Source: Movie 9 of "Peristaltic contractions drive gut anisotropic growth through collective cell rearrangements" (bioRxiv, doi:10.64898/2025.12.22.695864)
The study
The authors culture pieces of chicken embryonic caecum (paired gut tubes that branch off the main tract), alter their movement with drugs or light, and study how the gut grows.

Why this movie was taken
It tests optogenetic control in the presence of Ani9, an inhibitor of the Ca2+-activated Cl- channel Ano1/TMEM16A (50 µM). A short fragment (P2) from the proximal caecum of a day 10 embryo (E10), electroporated with the light-gated channel ChR2(D156C)-mCherry, is filmed from above in a glass-bottom dish. The view is greyscale; no colour marker is described for it. A title card gives three consecutive parts: no blue light (3 min), blue light at 120-s intervals (three stimulations), and at 30-s intervals (six). Each stimulation is a 2-s train of 470 nm pulses. Images every 0.5 s. A clock is printed; it may restart in each part. No scale bar is visible in the frames checked.

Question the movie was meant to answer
How does the fragment behave in Ani9 without blue light and with it at each interval?

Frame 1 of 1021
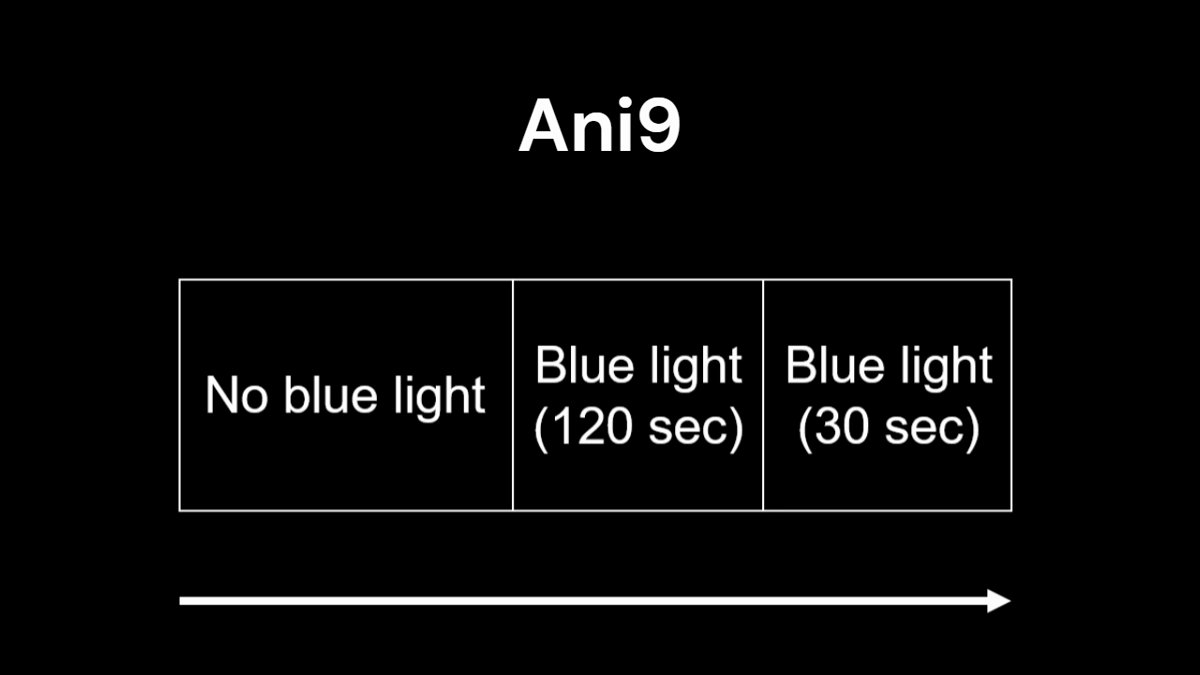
The system is a short tube of day 10 chick caecum, an epithelial lining wrapped in mesenchyme and developing smooth muscle, with enteric neurons and probably pacemaker-type interstitial cells (ICC) in the wall. In embryonic chick gut generally, early contractions are largely myogenic: Ca2+ rises in muscle, spreads between coupled cells, and the circular layer squeezes the tube. In ICC of more mature gut, Ca2+ release opens Ano1, Cl- leaves the cell, and the resulting depolarization recruits voltage-gated Ca2+ channels in coupled muscle.

Ani9 should remove that Ano1 step. ChR2(D156C) offers a way around it, since blue light opens a cation channel that depolarizes the cells carrying it, probably muscle or its mesodermal neighbours, though the background does not say which. If the contractile machinery and coupling survive Ani9, light should still evoke contractions. The two intervals then ask whether the wall follows slow and faster pacing; D156C closes slowly in other cells, so lingering depolarization or incomplete recovery could limit the response at 30 s.

The fragment itself is not yet visible: this title card only names Ani9 and the three parts, so its resting tone and any spontaneous contractions remain unknown until the no-light period begins.

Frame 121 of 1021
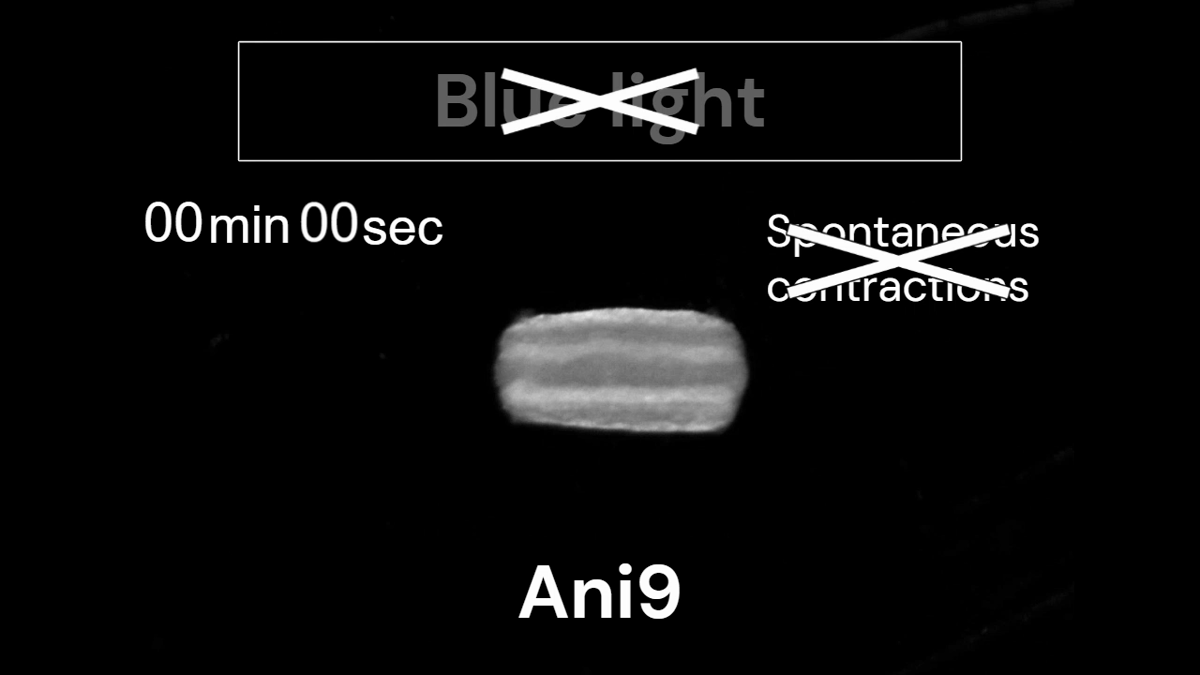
The fragment enters the no-light period as a relaxed-looking tube: its width is nearly even along its length, with no ring of circular muscle pinching it. Lengthwise bands, roughly mirrored about a darker midline, probably reflect the concentric wall seen from above, with outer mesenchyme and muscle flanking inner mucosal layers and the lumen. The bands run almost straight from one cut end to the other, so no local squeeze is distorting the wall now. The ends are rounded, perhaps because the cut edges have drawn in.

The authors' label says spontaneous contractions are absent in Ani9. That would fit loss of Ano1-driven depolarization, leaving the muscle below its threshold for Ca2+ entry. However, this is the clock's zero point, and one still shape cannot distinguish a silent gut from one between contractions. The coming three minutes must show that, and without an untreated period here, silence alone would not prove that Ani9 caused it.

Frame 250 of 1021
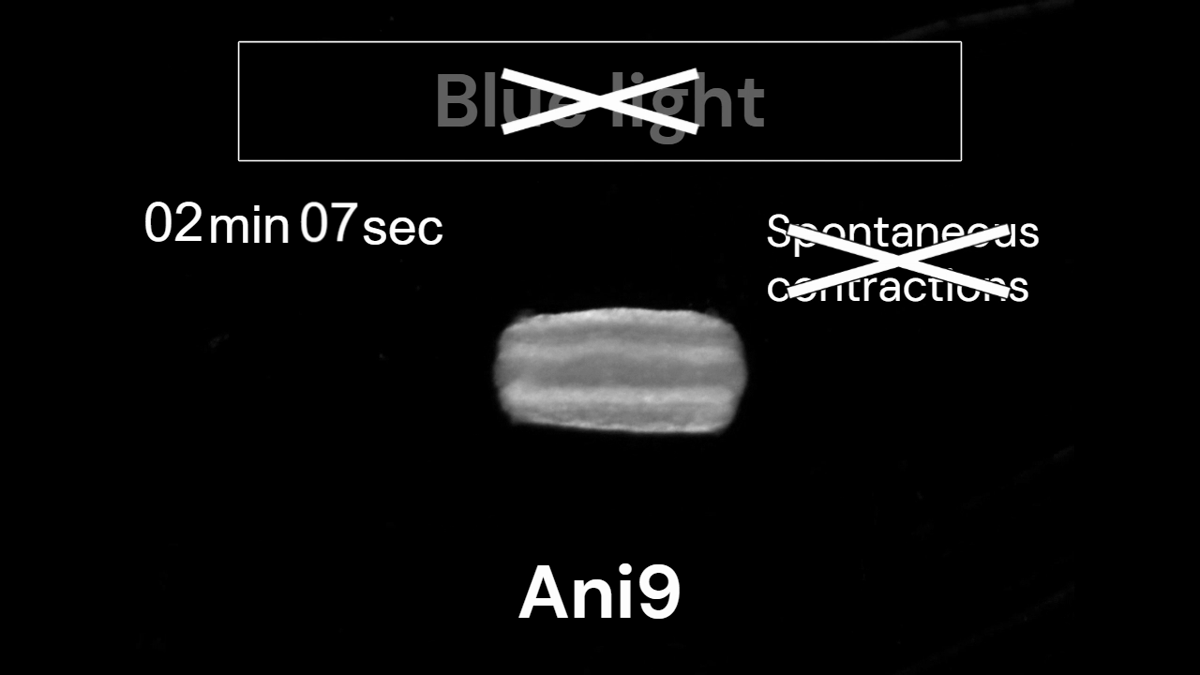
The caecal wall stays at rest through the first two minutes without blue light: followed every 2 s, the tube's length varies by well under 1%, its width is steady and its inner bands stay nearly straight, with no ring of circular muscle pinching them. This supports the authors' label. A fragment from the same study given only the vehicle, DMSO, behaves differently over the same period, with local squeezes bending its wall and changing its length by about 3-4%, so quiescence is not simply what a cut P2 piece does in this dish.

The steady width adds that resting tone is not drifting. Ani9 has not left the muscle in a slowly tightening state, nor is the wall visibly slackening further. Probably membrane potential stays below the threshold for a coordinated Ca2+ rise, as expected if Ano1 normally supplies the starting depolarization. Small Ca2+ events could still occur in single cells without moving the wall.

Stillness alone cannot separate a missing trigger from muscle that can no longer contract, or from damage or off-target drug action; a prompt response to light would show that the contractile machinery still works.

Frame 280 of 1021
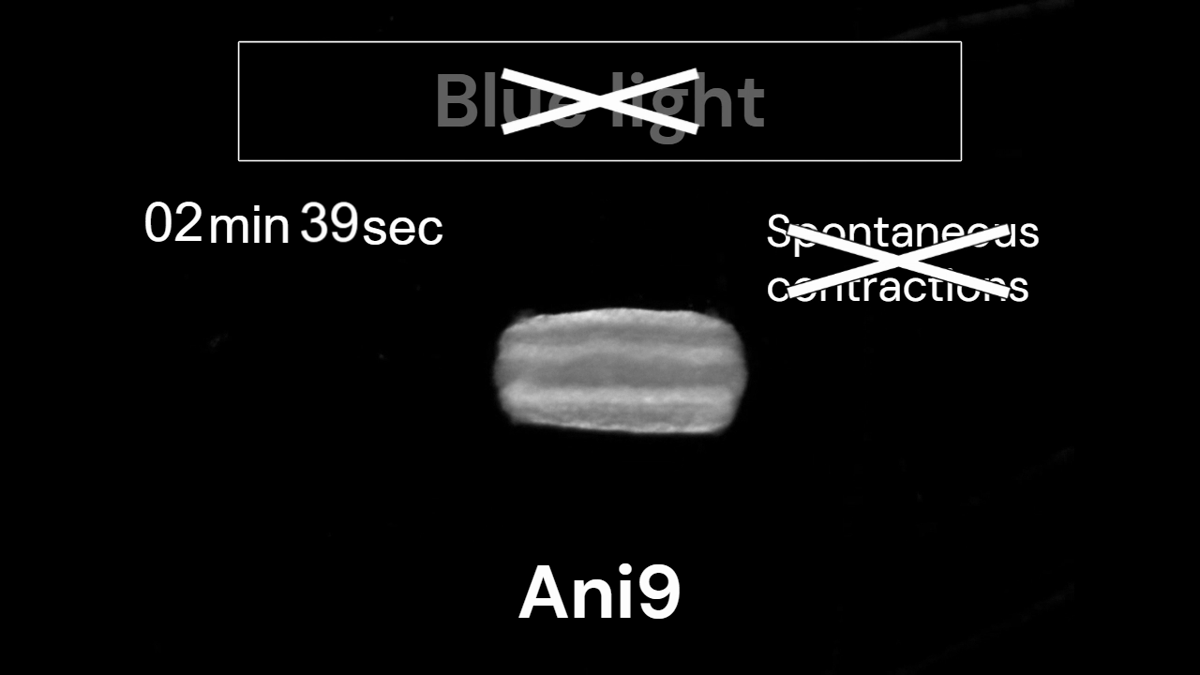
The caecal wall stays quiescent from 2 min 07 s to 2 min 39 s. Followed every 2 s, the outer wall, the inner bands and both cut ends hold their positions, with no narrowing and no slow recovery that would betray a recent squeeze. A squeeze in this tissue that relaxes over many seconds could not have been missed.

The stillness extends to the ends as well as the middle, so no part of the fragment is acting as a local pacemaker strong enough to move even its own stretch of wall. That does not tell whether the rhythm itself has stopped: pacemaker-type cells could still release Ca2+ rhythmically while blocked Ano1 fails to turn it into depolarization of the muscle, and Ca2+ or voltage activity too weak to move the wall would be invisible here. Whether the muscle can still contract remains untested until blue light arrives.

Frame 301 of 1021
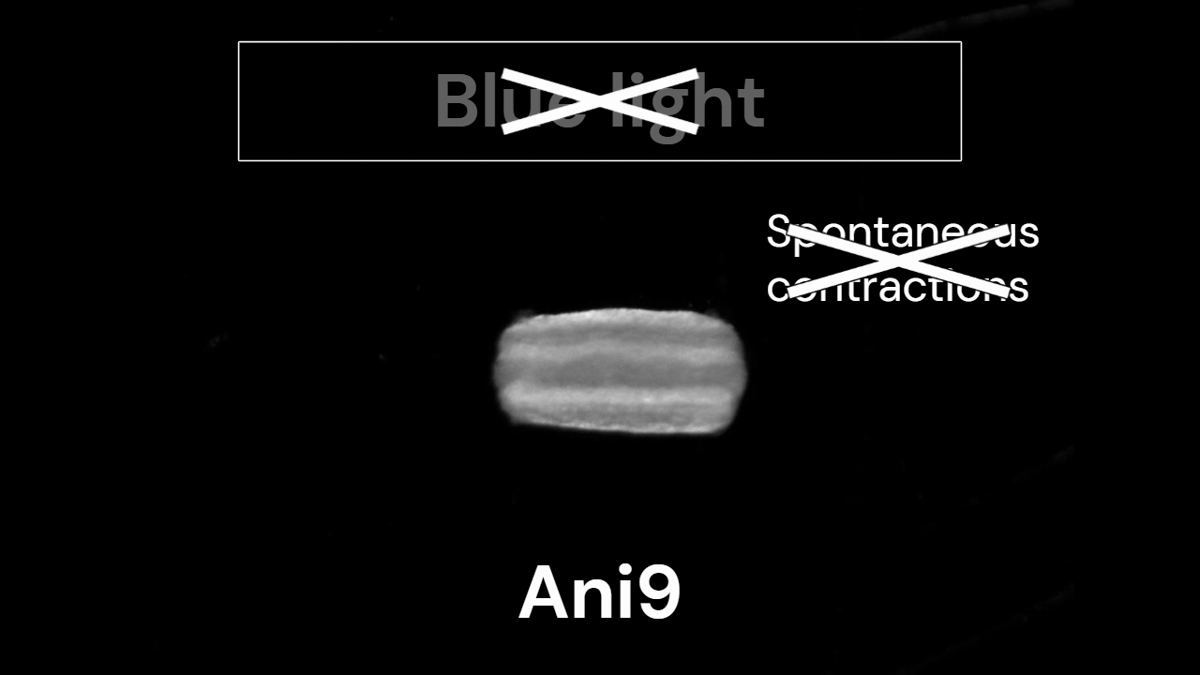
The caecal wall shows no contraction as the no-light period closes: its outer edges, inner bands and cut ends keep their positions, with no ring of narrowing and no gradual change in tone. The printed clock is hidden after 2 min 39 s, but the fine grain of the tissue keeps changing as it did before, so this is still live recording. At the unchanged pace it completes the stated three minutes, and it extends the quiet baseline.

Over the whole period the fragment's length varies by less than 1%. The baseline is therefore a relaxed wall without visible spontaneous squeezes, against which a contraction time-locked to blue light should stand out.

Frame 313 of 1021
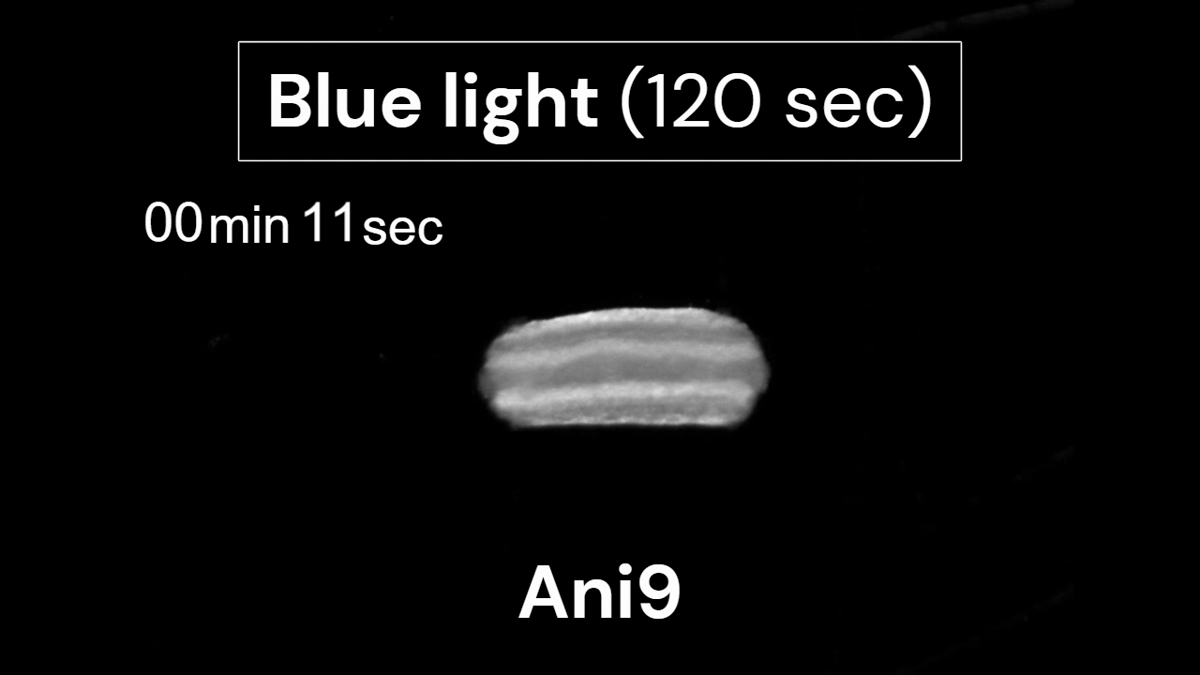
The caecal muscle contracts with the first blue light, so Ani9 has left its contractile machinery working. By 1 s on the restarted clock the fragment is already about 12% longer than at rest. At 3-5 s it is about a sixth longer (17%) and 8% narrower, then begins a slow return, still about 14% extended at 11 s. Narrowing with lengthening points to circular muscle: as it tightens the girth, nearly incompressible tissue is pushed lengthwise, and the measured narrowing is what a tube of constant volume should show. The inner layers bulge from both cut ends. In other embryonic chick gut, circular contractions likewise stretch the wall lengthwise (PMC8206791).

The whole length responds without a travelling ring at 2-s sampling, probably because light depolarizes many cells at once. ChR2 cation entry presumably opens voltage-gated Ca2+ channels, bypassing the blocked Ano1 step. This weakens the damage or muscle-failure explanation for the earlier quiescence and favours a missing trigger, although Ani9's specificity remains untested here. The slow decline may reflect slow D156C closure, lingering Ca2+ or passive recoil; repeated time-locked responses would strengthen the link to light.

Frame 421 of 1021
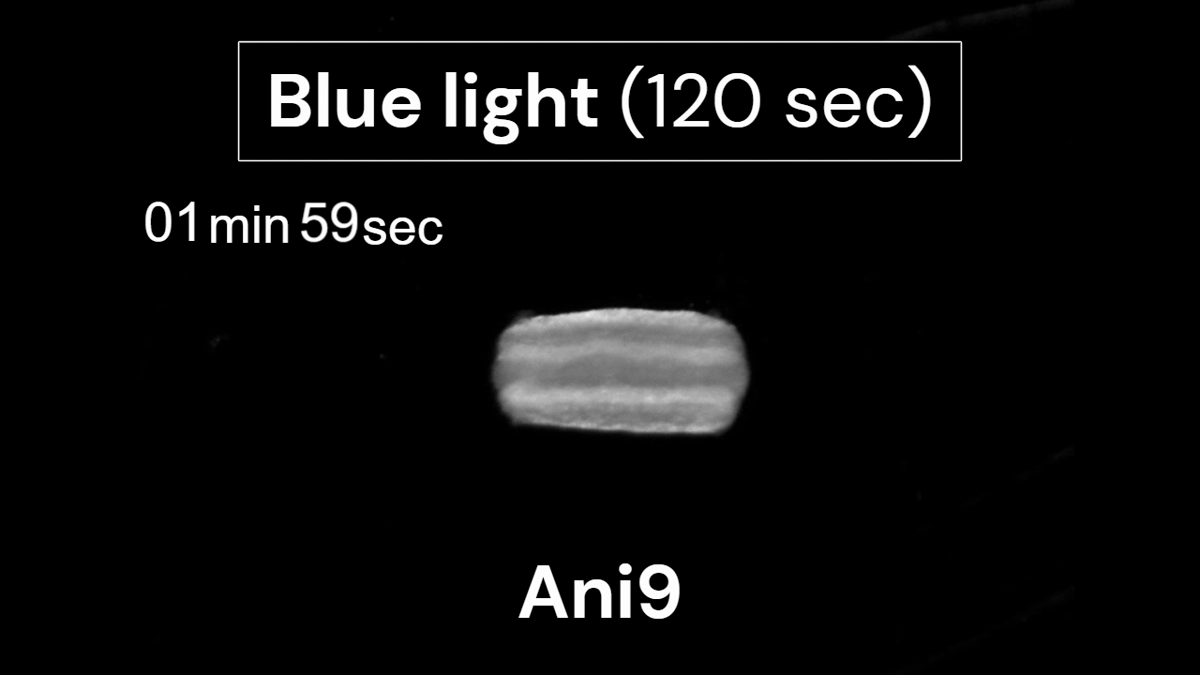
The circular muscle relaxes through the rest of the first 120-s interval without a second squeeze. Recovery has two phases: about two-thirds of the remaining shortening is over by 29 s, with the girth widening as the length falls, then length creeps back slowly and is nearly steady from about 1 min 23 s to 1 min 59 s, about 1-2% above its length before light. One light train therefore produces one contraction, and the wall enters the second stimulation quiescent.

The early phase probably reflects Ca2+ being pumped out or back into stores, with crossbridges detaching; the slow tail could be viscoelastic recoil or residual tone. In other cells, D156C stays open with a time constant of about 76 s (cited in PMC10245550). If so here, channel closure alone may not set the early relaxation, and inactivating Ca2+ channels could end contraction despite lingering depolarization. The return is smooth at every 2-s step, with no rhythm or twitch breaking it, so light seems to supply a trigger without restarting pacemaking.

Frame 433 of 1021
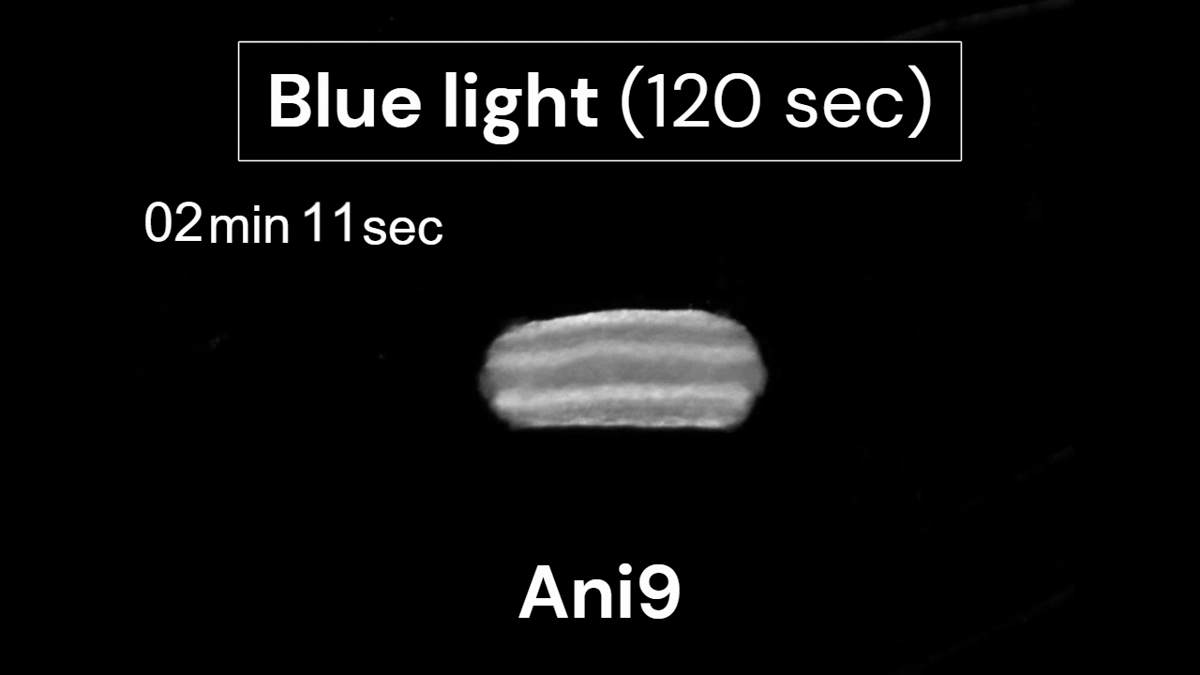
The circular muscle contracts again with the second light train, so recovery over the 120-s interval is enough for another response in Ani9. The wall is at rest at 1 min 59 s. By 2 min 01 s the fragment is already about a tenth longer and slightly narrower, it peaks near a sixth beyond its resting length at 2 min 03-05 s, and by 2 min 11 s it has lost about a third of that gain. The inner layers again bulge from both cut ends, with no travelling ring.

This repeat, after a long quiet interval, makes chance timing of a spontaneous contraction much less likely. The similar size and course suggest that membrane excitability and Ca2+ supply largely recover between trains. Relaxation starts while the "Light" label is still shown, but that label outlasts the stated 2-s train, so it cannot show relaxation during illumination. Light-induced heating or opsin-independent effects are unlikely: in the same study's side-by-side test, Ani9-treated fragments without ChR2 did not move under light at this interval, while their ChR2-carrying neighbours lengthened by about a fifth each time.

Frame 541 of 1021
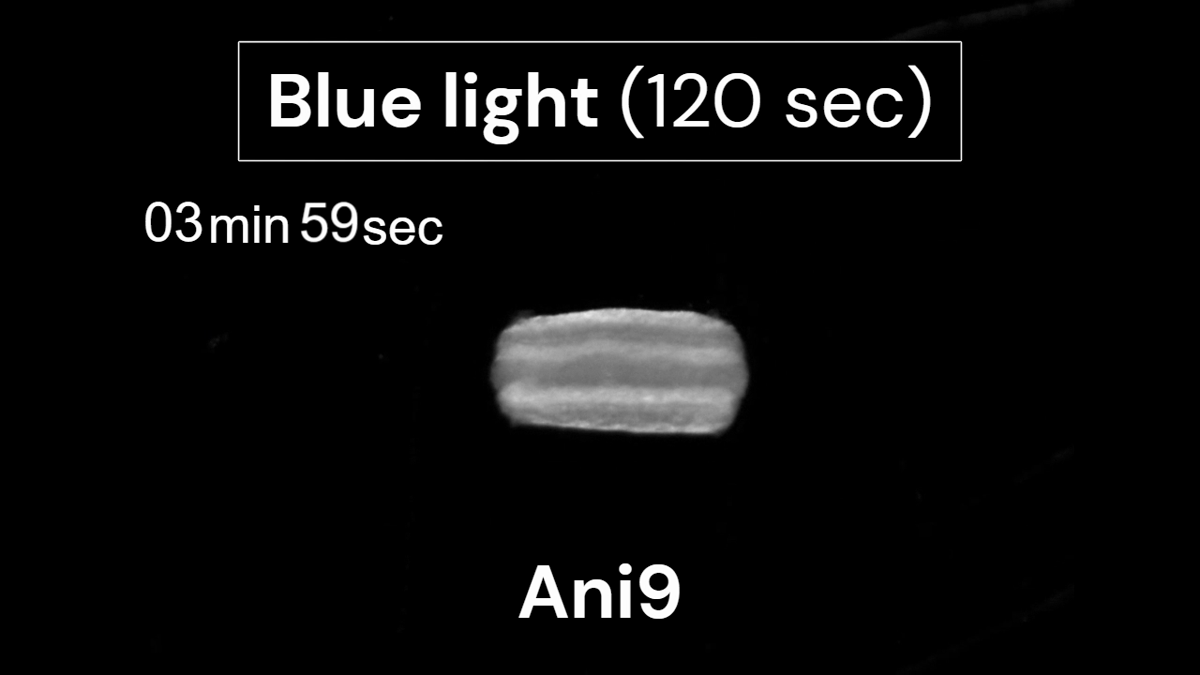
The circular muscle relaxes after the second contraction and triggers no visible further squeeze before the third train is due. Recovery again has two phases: about 60% of the remaining shortening is complete by 2 min 29 s, then length creeps down and is nearly steady from 3 min 23 s to 3 min 59 s. As the wall widens, the inner layers draw back at the cut ends.

The matching course after both trains suggests a reproducible relaxation process rather than a progressive loss of contractility. Ca2+ removal and crossbridge detachment probably dominate early, with viscoelastic recoil or fading tone later. Two trains have not restarted a visible rhythm: the return is smooth at every 2-s step.

About 29 s after the second train was due, the fragment is still roughly 4% longer than at the end of this interval. At 30-s pacing, the next train would therefore probably reach an incompletely relaxed wall, so residual tone or shape could carry over even if membrane excitability has recovered.

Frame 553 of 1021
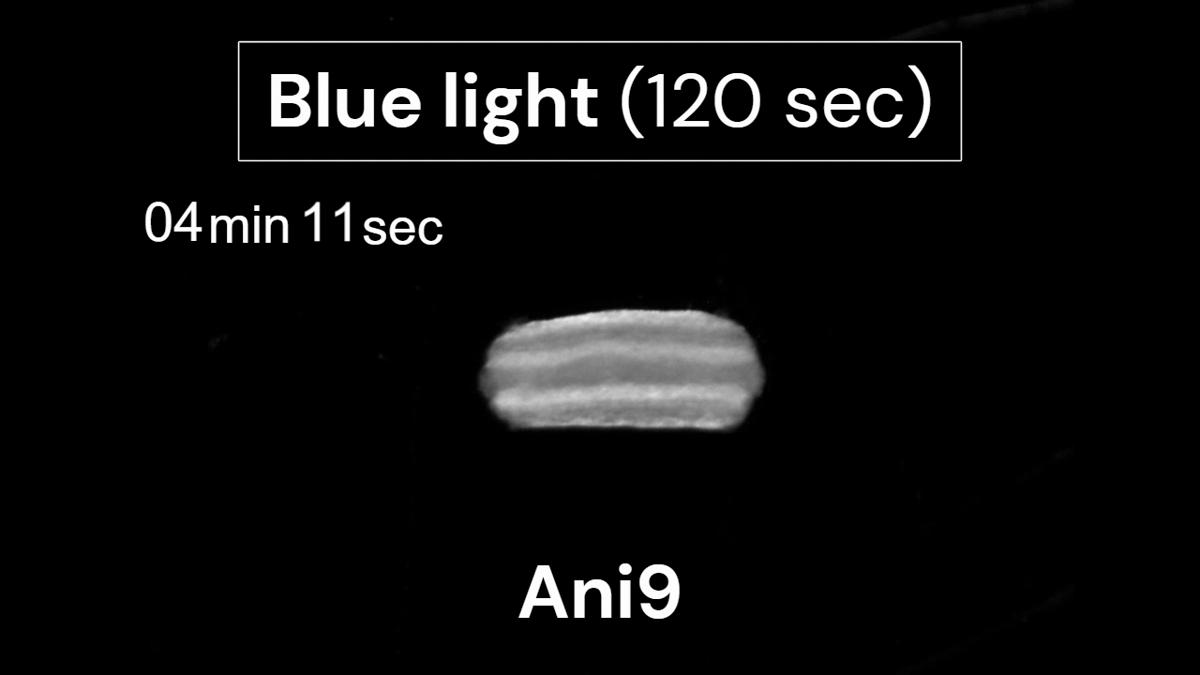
The circular muscle contracts for a third time with the third light train, so in Ani9 every train at the 120-s interval has produced one contraction. The wall is at rest at 3 min 59 s. By 4 min 01 s the fragment has reached about two-thirds of its peak extension, and it peaks near a sixth beyond resting length at 4 min 03-05 s. It then shortens slowly and is still about a tenth longer than at rest at 4 min 11 s.

The peak length gain goes with roughly 7-8% narrowing, close to what a tube of constant volume should show, which supports circular squeeze over passive stretching. The fast rise probably reflects near-simultaneous Ca2+ entry across the wall, and the slower fall Ca2+ removal and recoil.

Peak size is nearly the same after all three trains (about 16-17%), so neither strong fatigue nor build-up appears. ChR2 therefore probably still depolarizes the muscle effectively after 120 s. Faster pacing will test whether 30 s is enough.

